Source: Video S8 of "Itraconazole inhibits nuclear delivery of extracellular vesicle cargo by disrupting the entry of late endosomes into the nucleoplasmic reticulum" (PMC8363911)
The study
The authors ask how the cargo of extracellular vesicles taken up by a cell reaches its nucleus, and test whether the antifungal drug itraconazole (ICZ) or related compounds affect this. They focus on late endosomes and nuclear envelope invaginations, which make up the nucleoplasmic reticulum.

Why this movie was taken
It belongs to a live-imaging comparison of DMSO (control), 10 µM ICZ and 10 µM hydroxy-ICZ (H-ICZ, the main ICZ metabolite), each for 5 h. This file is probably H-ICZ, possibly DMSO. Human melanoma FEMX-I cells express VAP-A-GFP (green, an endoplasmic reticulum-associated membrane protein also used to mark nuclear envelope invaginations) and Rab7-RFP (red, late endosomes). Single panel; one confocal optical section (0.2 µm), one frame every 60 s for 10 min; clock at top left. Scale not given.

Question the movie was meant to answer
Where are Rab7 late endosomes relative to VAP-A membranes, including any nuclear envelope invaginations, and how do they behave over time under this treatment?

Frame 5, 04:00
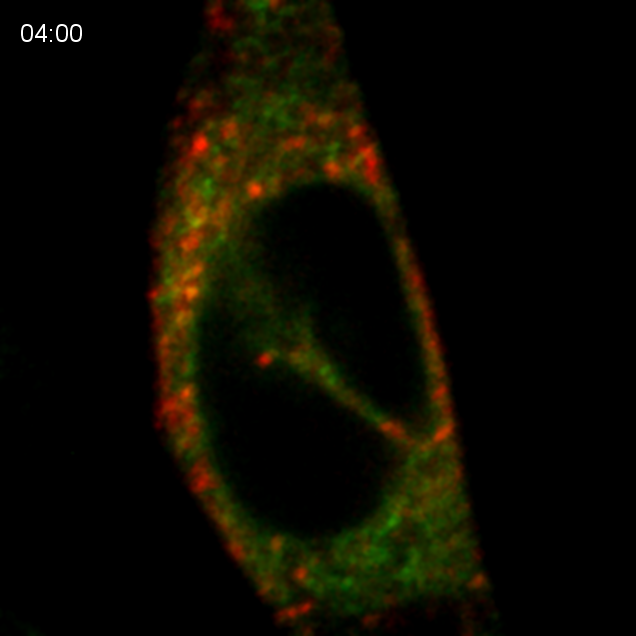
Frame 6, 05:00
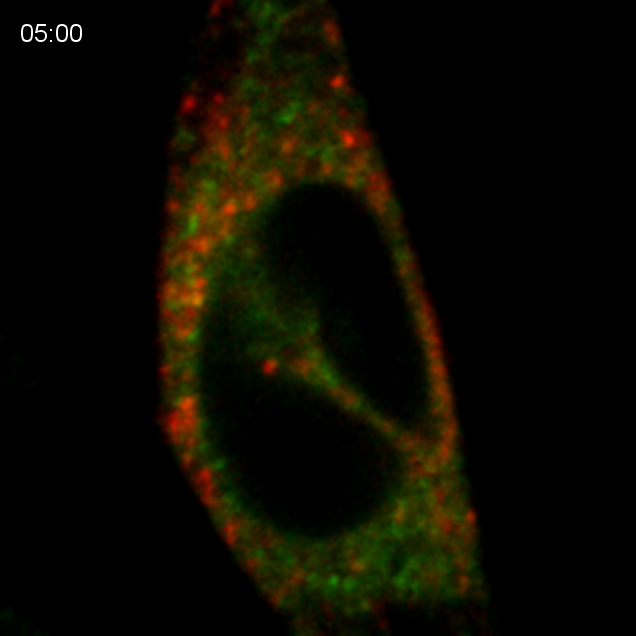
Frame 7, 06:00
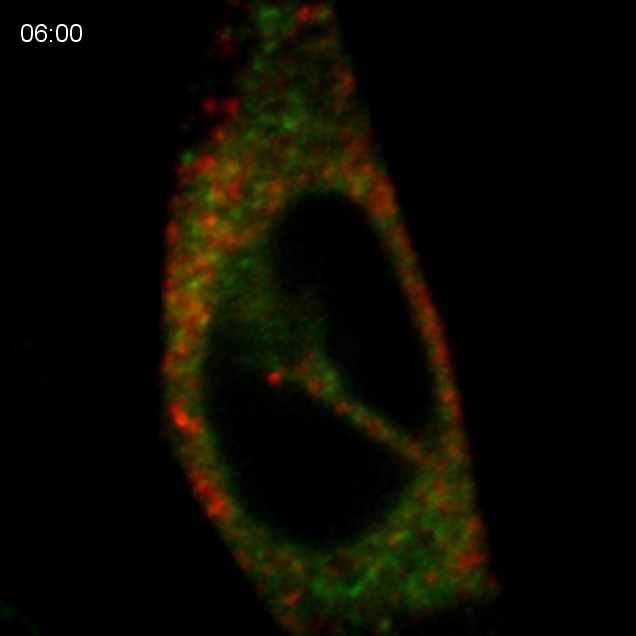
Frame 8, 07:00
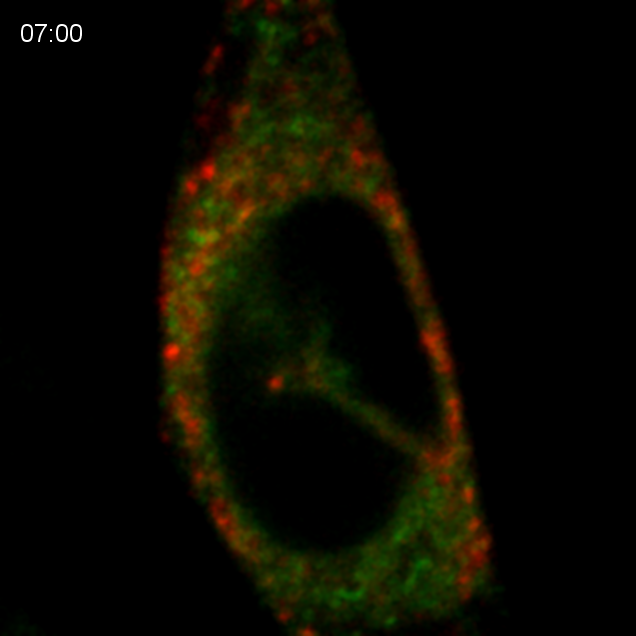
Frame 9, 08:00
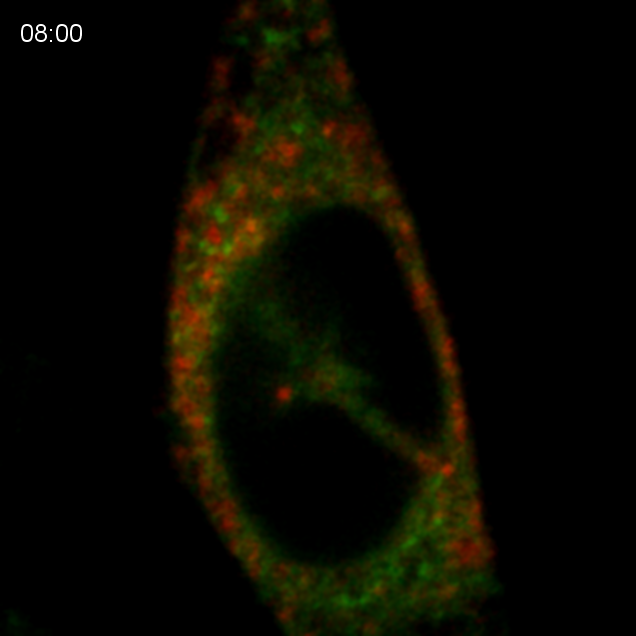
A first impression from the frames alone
The resident endosome keeps pace with the nucleus while the fold's VAP-A junction lags, so the gap between them widens. Seen, by eye: at 04:00 the Rab7 spot lies almost level with the VAP-A junction at the stalk's inner end. By 10:00 it lies clearly beyond the junction on the lower-lobe side, and the trend over the intervening frames is fairly steady. The spot has travelled about as far as the nuclear poles, and the junction somewhat less. Inference: an endosome held by a short VAP-A bridge to the labelled junction should follow the junction. One that follows the nucleus instead may be held by a separate membrane pocket, a thin or VAP-A-poor wall, or something on the nuclear side. This would weigh against the visible VAP-A junction as its anchor and goes beyond the notes' statement that spot, stalk and nucleus move together. The main caveat is that the junction is broad early and sharp late, so a slightly different optical section could mimic the separation.

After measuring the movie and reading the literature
Endosome–fold gap rotates but does not widen
In one cell, a bright endosome deep in a folded nucleus stays fixed in the nucleus while the brightest part of the fold's membrane shifts to the endosome's other side, but the distance between them does not grow, and one optical slice cannot say whether the membrane moved or the slice did.

What cannot be tested comes first. The claim that the endosome is held by something other than the visible VAP-A junction needs z-stacks, a nuclear membrane marker and depletion of the tether. None exists; this is one spot in one cell in one optical section. The test that could be run, distance from spot to junction, came out against the claim.

The cell is the DMSO control. It matches the top row of Fig. S5d, where the authors already mark this endosome as stationary.

Seen: once frames are registered to the nuclear outline, the spot is fixed in 8 of 8 frames from 03:00 (SD 0.8 and 3.1 px, up to about 0.15 µm), after moving about 16 px in the first three minutes. Along the nuclear axis, it passes from one side of the brightest VAP-A patch to the other between 04:00 and 10:00 in 7 of 7 junction definitions. But the distance is smaller, not larger, at the end in 7 of 7 (54-64 to 47-52 px). The offset also ran the opposite way from 00:00 to 04:00, so the chosen window begins near an extreme.

Inferred: the bright patch is an unreliable landmark. The stalk dims more than the image and broadens, and a new VAP-A arm appears within two frames. A mix of early and late patterns describes 09:00 and 10:00 better than sliding the early pattern. At 08:00 the two tie, and the best slide grows smoothly to 18 px. Stable nuclear area, a bright spot and an unchanged rim speak against a whole-nucleus focus shift. I favour a branched fold tilting through the section at about 60%, with real movement of the branch point at about 33%.

Neither reading requires special anchoring. Green signal is present at the spot in 11 of 11 frames, which argues against a VAP-A-free site, though bleed-through could account for part of it. An endosome docked to any stiff part of the nuclear envelope would also follow the nucleus.

Elsewhere, 0 of 2 testable movies show widening: the H-ICZ FEMX-I spot fluctuates between 29 and 38 px from its stalk, and the SW480 spot in s010 stays 13-16 px from the fold tip while it is bright.

The nearest published account is the source paper itself; related papers propose late-endosome docking and describe branched invaginations. What remains as new is an axis reversal in one fold, cause unknown. The headline, a widening gap, is not there.

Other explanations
1. Real movement or remodelling of the fold's branch point past a stationary endosome (about 33%). For: smooth slide of about 18 px (0.9 µm), retreat of the fold's lower edge. Against: gain of the slid template falls to 0.62 and new arms are not explained by a slide. Stalk position at u = 40 in frames 8-11 (28-34 px) lies within the frame 1-6 scatter (24-39).
2. Anchoring independent of the visible junction (separate pocket, VAP-A-poor wall, nuclear-side hold), the reader's inference (about 7%). Untested: no nuclear membrane marker, no depletion. Against a VAP-A-poor site: green at the spot is 22-50 in 11 of 11 frames with nucleoplasm near 0. But bleed-through is not excluded: green/red at the spot is 0.14-0.29 and the lowest ratios elsewhere are 0.07-0.21, so part of that green may be bleed-through.
3. Drift, bleaching, registration: drift of about 46 px is removed; red falls 39% and green 24% over the movie, which does not move peaks; registration error is too small for a 30 px reversal.

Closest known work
Nearest: PMC8363911 (source, relevant passages and figures opened). Same endosome, called stationary; no nucleus-registered track and no junction analysis. What is left as new is only the axis reversal without widening, in one fold.
PMC7563309 (passages opened): model of late endosomes docking to outer nuclear membrane in invaginations through VAP-A, ORP3 and Rab7, leaving other tethers open; no relative-motion data in those passages.
PMC5362417 (passages opened): Rab7 and CD9-GFP at the tip of invaginations and branching invaginations in FEMX-I, with time-lapse; no separation measured there.
PMC10415338, PMC12224920 (passages opened): docking complex; no relative motion found.
PMC9243388, PMC5547041 (search openings only): variable, branching and dynamic nucleoplasmic reticulum.

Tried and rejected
First version of this report claimed clear hand-over between two membrane structures; the slide-versus-mix test supports that only at 09:00-10:00, so it was weakened. It also misfiled s010 as an ICZ movie without a spot; corrected after checks. Threshold 0.4 lost a lobe in frame 5, so 0.25 was used. Perpendicular distance to the extrapolated stalk (16-41 px) was too slope-sensitive. Two-component fits near the junction centre were degenerate. ICZ fold tracking drifted onto the rim. The bleed-through test was inconclusive because the selected pixels still contained VAP-A.

